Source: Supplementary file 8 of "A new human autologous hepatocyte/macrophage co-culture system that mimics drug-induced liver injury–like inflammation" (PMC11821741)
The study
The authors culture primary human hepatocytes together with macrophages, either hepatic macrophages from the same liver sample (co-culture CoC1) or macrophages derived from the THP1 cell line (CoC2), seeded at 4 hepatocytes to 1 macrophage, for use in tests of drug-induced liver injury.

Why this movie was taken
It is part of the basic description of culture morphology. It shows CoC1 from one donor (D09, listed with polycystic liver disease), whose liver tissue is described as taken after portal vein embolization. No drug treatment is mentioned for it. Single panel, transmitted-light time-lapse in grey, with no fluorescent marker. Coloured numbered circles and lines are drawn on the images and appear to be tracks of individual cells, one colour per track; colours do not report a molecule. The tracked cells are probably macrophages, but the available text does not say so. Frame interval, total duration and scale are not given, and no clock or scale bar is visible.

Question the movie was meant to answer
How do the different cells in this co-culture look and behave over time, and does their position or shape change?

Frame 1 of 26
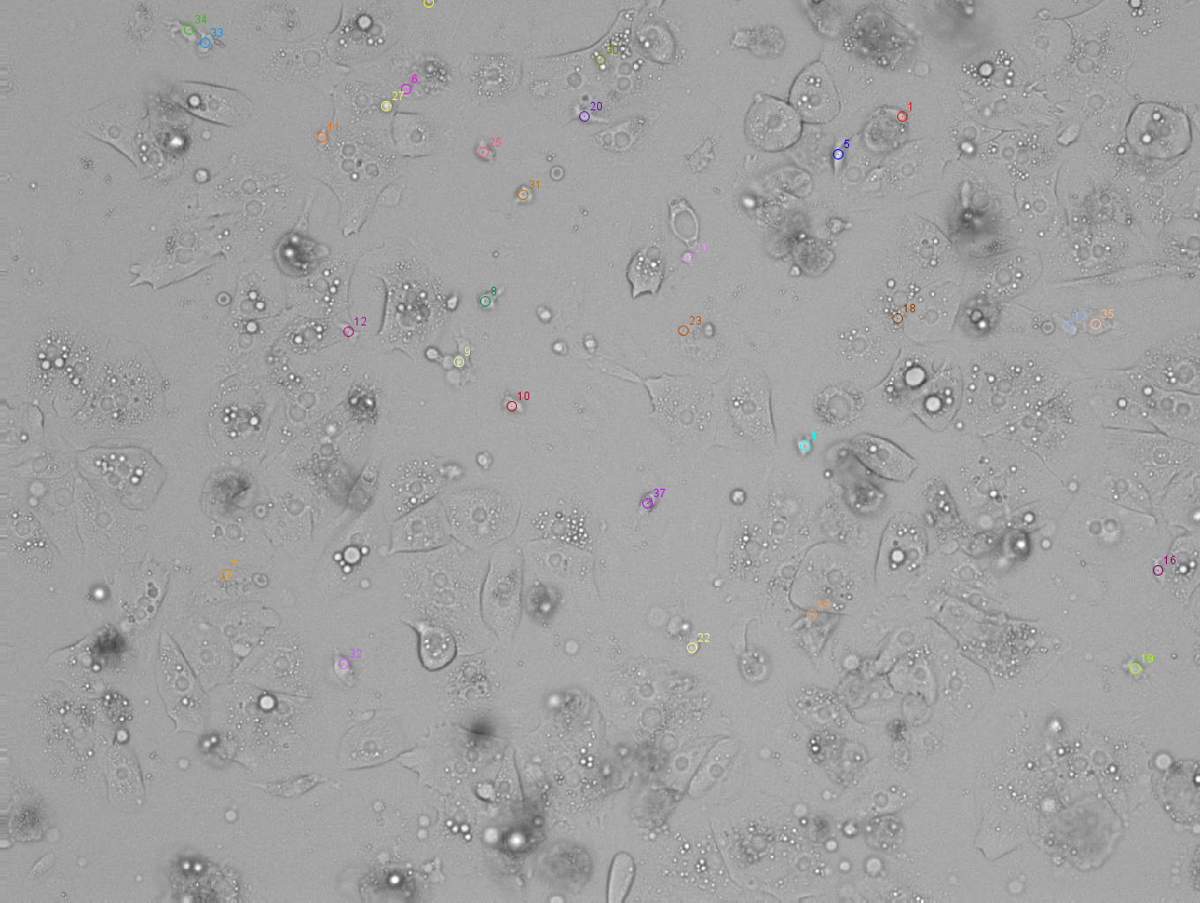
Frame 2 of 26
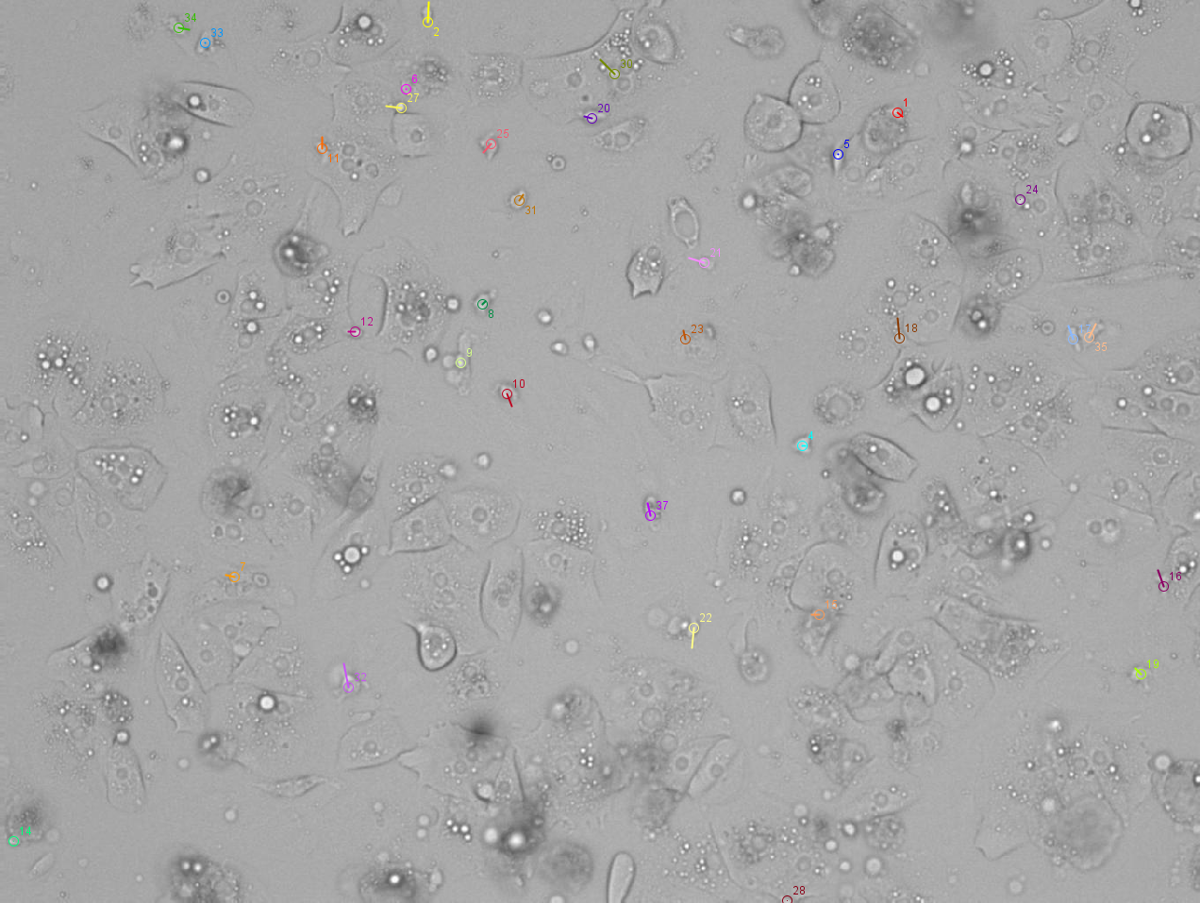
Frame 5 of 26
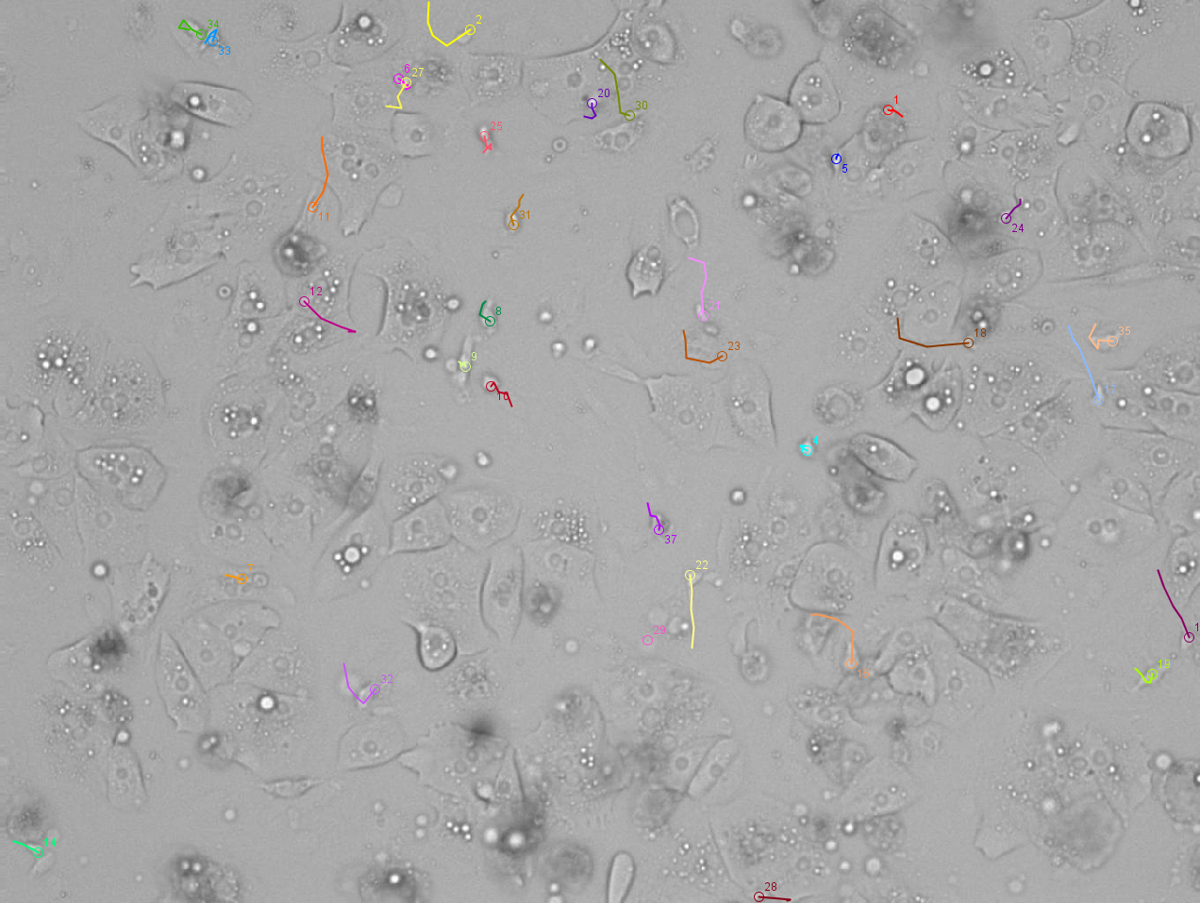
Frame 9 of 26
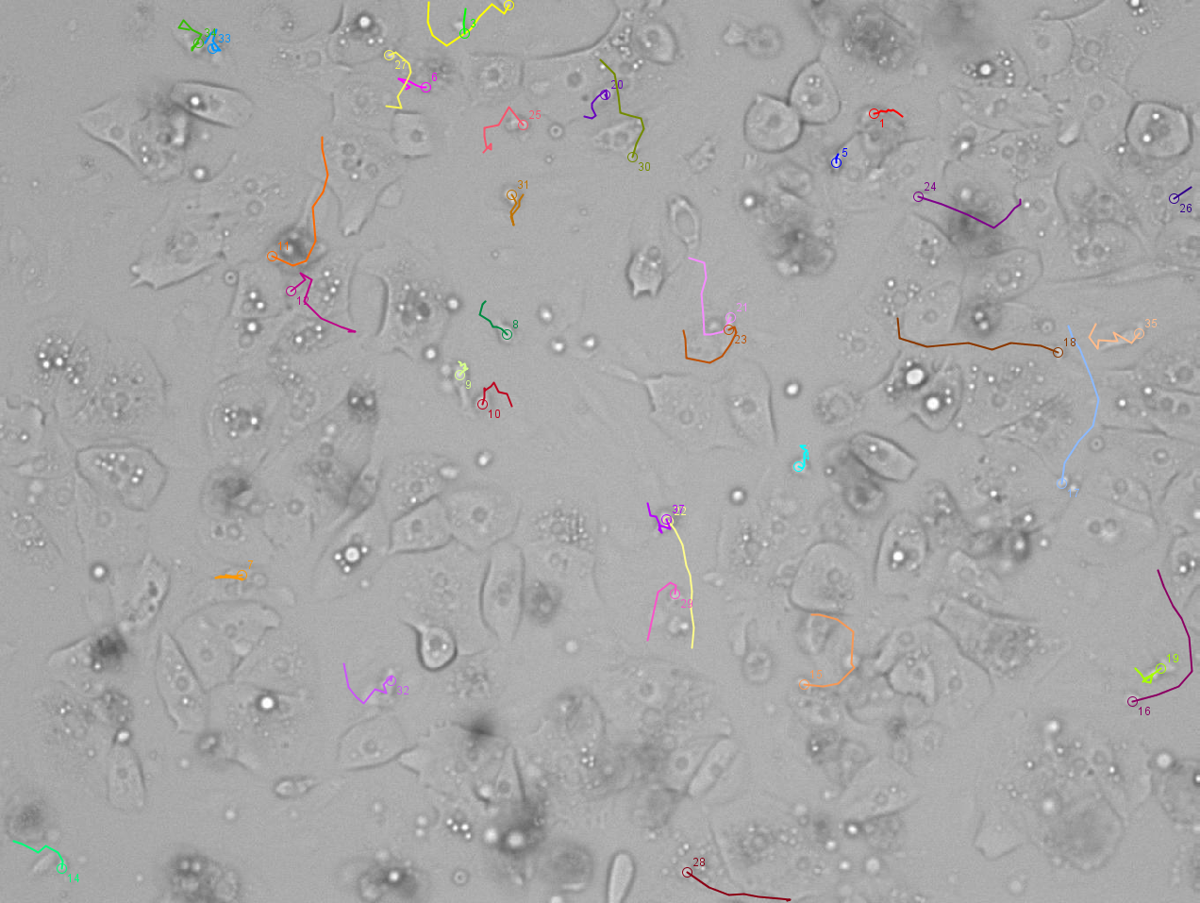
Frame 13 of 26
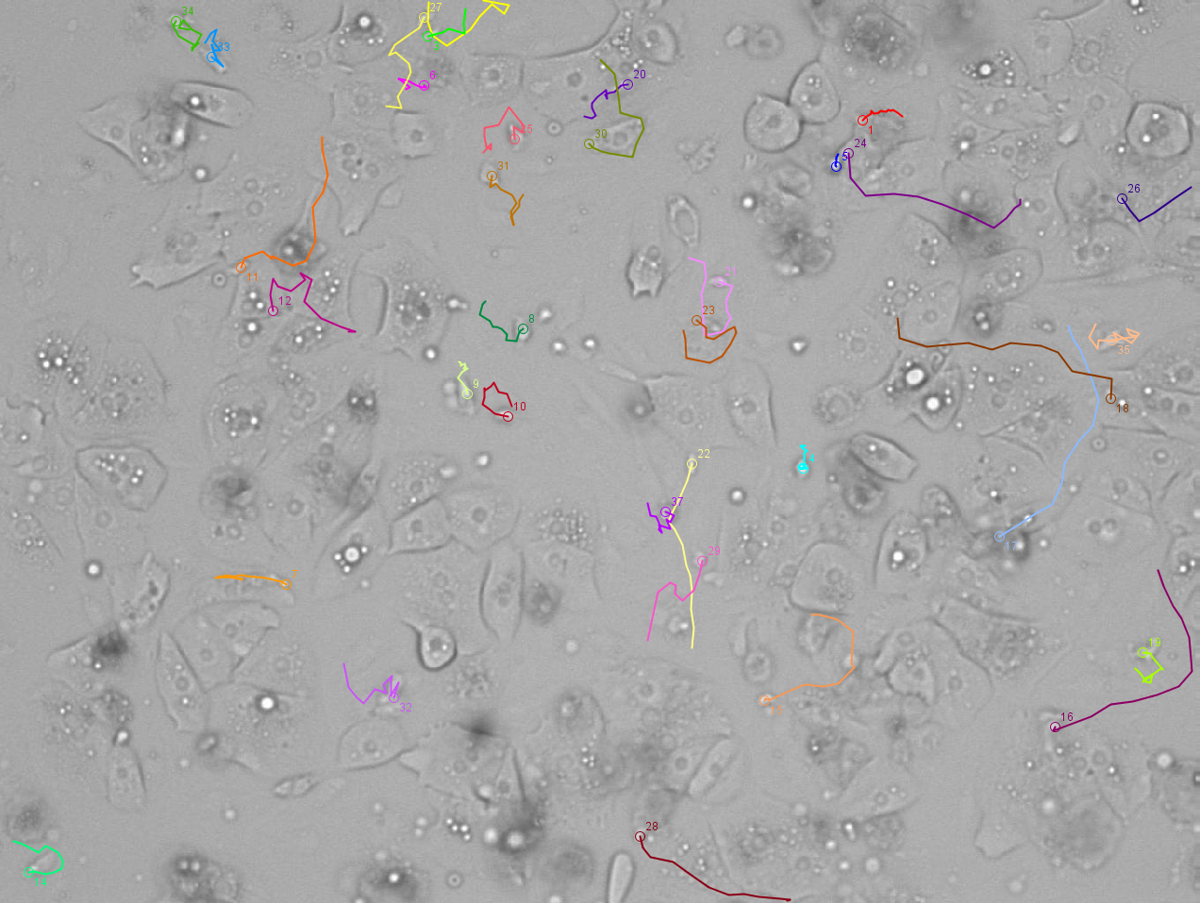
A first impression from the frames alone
Repeated orbit in one direction, with the second lap close to the first. Seen: 23 goes round the body in the same sense throughout, closes the loop near frames 19-21 and retraces the far side, reaching at frame 26 almost the place it held near frame 8. That suggests a lap of roughly 18 frames. Inference: edge guidance could hold it on the path, but a constant direction also needs a persistent front. Alternatively the mark follows a ruffle or protrusion travelling round the rim of one flat, unrecognised macrophage, which would make this a rotating cortical wave instead of migration around another cell.

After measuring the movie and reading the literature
One slim crescent circles a flat body
In one human liver-cell culture movie, one tracked object, seen as a thin bright crescent, goes round a stationary granular body about 1.7 times in one direction at about 17 frames per lap, and the images cannot show whether it is a small cell crawling round another or a ruffle running round one cell's rim.

In this co-culture of human hepatocytes and liver macrophages, track 23 goes round a flat granular body above two hepatocytes. This report concerns that one object. The tests that would say what it is (nuclear, membrane or actin labels, a longer recording) cannot be run on this movie, so its nature is untested.

The orbit is real. The marks wind about 1.7 turns counter-clockwise on screen, with a median of 23 of 25 steps in that sense, and from frame 20 they lie within 7 px of first-lap points 17-19 frames earlier. The first reader was right about direction and nearly right about lap time; the path first returns to its start at frame 16. The pixels show it too. With the overlay masked and static structure removed, a thin bright crescent runs along the lower and right rim in frames 3-10 and along the upper-left, left and lower rim in frames 15-25. It sits at 275 degrees in frames 5 and 22, a lap of 17 frames. A search ignoring the marks finds +22 degrees per frame, equalled by 1 of 243 random places. Drift is negligible. The granules inside do not turn.

Several results count against a simple reading. In frames 11-14 the crescent is lost beside a bright round cell that cell 21 has just visited, so the link between laps depends on the annotator. The crescent trails the mark by up to 82 degrees and is ahead of it in frames 1-2. Frames 17-19 are 8-14 px off the first lap. Before static structure was removed, a reversed path scored almost as well.

A small cell creeping along another's edge is the better guess (about 58%): slim bright cells 21 and 22 roam the same area, and the path strays from the rim. But no nucleus is seen, the crescent is fainter than those cells, and its size overlaps theirs. A ruffle running round one flat cell (about 30%) would leave the granules still just as well. Edge guidance and a persistent front are inferences.

The passages read in the paper report many migratory macrophages in this donor and crawling under and between hepatocytes, but no circling. Fig. 2 shows no tracks, and the legend of Fig. S3, whose picture could not be displayed, does not include this movie. In 4 other movies viewed as sampled frames, 0 showed repeated laps. Small motile cells encircling hepatocytes, and macrophages making loops, are described in rat liver cultures (PMC13511627). What remains is one human example with one sense for 1.7 laps and a measured lap time.

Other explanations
1) One flat cell with a protrusion or ruffle rotating round its rim, about 30%. For: narrow arc on the rim, constant sense, near-constant rate, stationary centre, no nucleus under the mark, changing brightness. Against: the departures from the rim at frames 10-12 and 17-19. Stationary granules fit both readings and decide nothing. Untested without labels. 
2) Identity switch near frames 9-14, two objects each doing part of the circuit, about 10%. For: cell 21 meets 23 there and the crescent is not followed in frames 11-14. Against: same sense and similar rate before and after; cell 21 leaves upwards while another bright blob stays on the rim at frame 10. Untested beyond viewing. 
3) Drift, overlay or compression artefact, about 2%: drift at most 0.2 px, overlay masked, matched by 1 of 243 and 0 of 788 random places.

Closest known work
Nearest, opened (passages): PMC13511627, live imaging of small, very motile telocyte-like cells in rat primary hepatocyte and non-parenchymal cultures. It reports 'extended encircling (loops)' of single hepatocytes or small groups, and loops by Kupffer cells/macrophages in adapted non-parenchymal cultures. Same: a small motile liver cell looping round a resident cell in primary culture. What is left as new: human co-culture, and one object keeping one sense for about 1.7 laps with a measured lap of about 17 frames; neither point appeared in the passages read. 
Seen as title and abstract only: PMC10499897 (immune-like cells sense curvature to get round obstacles; ours stays on the boundary); PMC5481797, PMC3080874, PMC5762918 (circular dorsal ruffles and travelling membrane or cortical waves; related to the one-cell rival, but not described there as one crescent going round a liver macrophage's rim). 
PMC7929972 (opened by keyword only, no match for rotation terms): GTPase spiral-wave models.

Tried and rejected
Ring-template tracking failed in several frames and was corrected by eye. Automatic winding of all coloured tracks failed for most colours, so how common looping is was not measured; only tracks 8 and 10 were checked by eye (about one open loop each, no repeat lap). Before static structure was removed, the reversed-direction score (3.37) was close to the forward one (3.53 at -40 deg), and the forward peak at +40 deg (4.37) came from the first lap only, where that offset meets the round bright cell; only the static-removed version is relied on. One random place of 243 equalled or beat the target. Rotation of central granules: none found. The size comparison with cells 21 and 22 is limited by overlay masking and did not separate them. Regional medians showed a granular disc but no clear nucleus or second cell boundary.

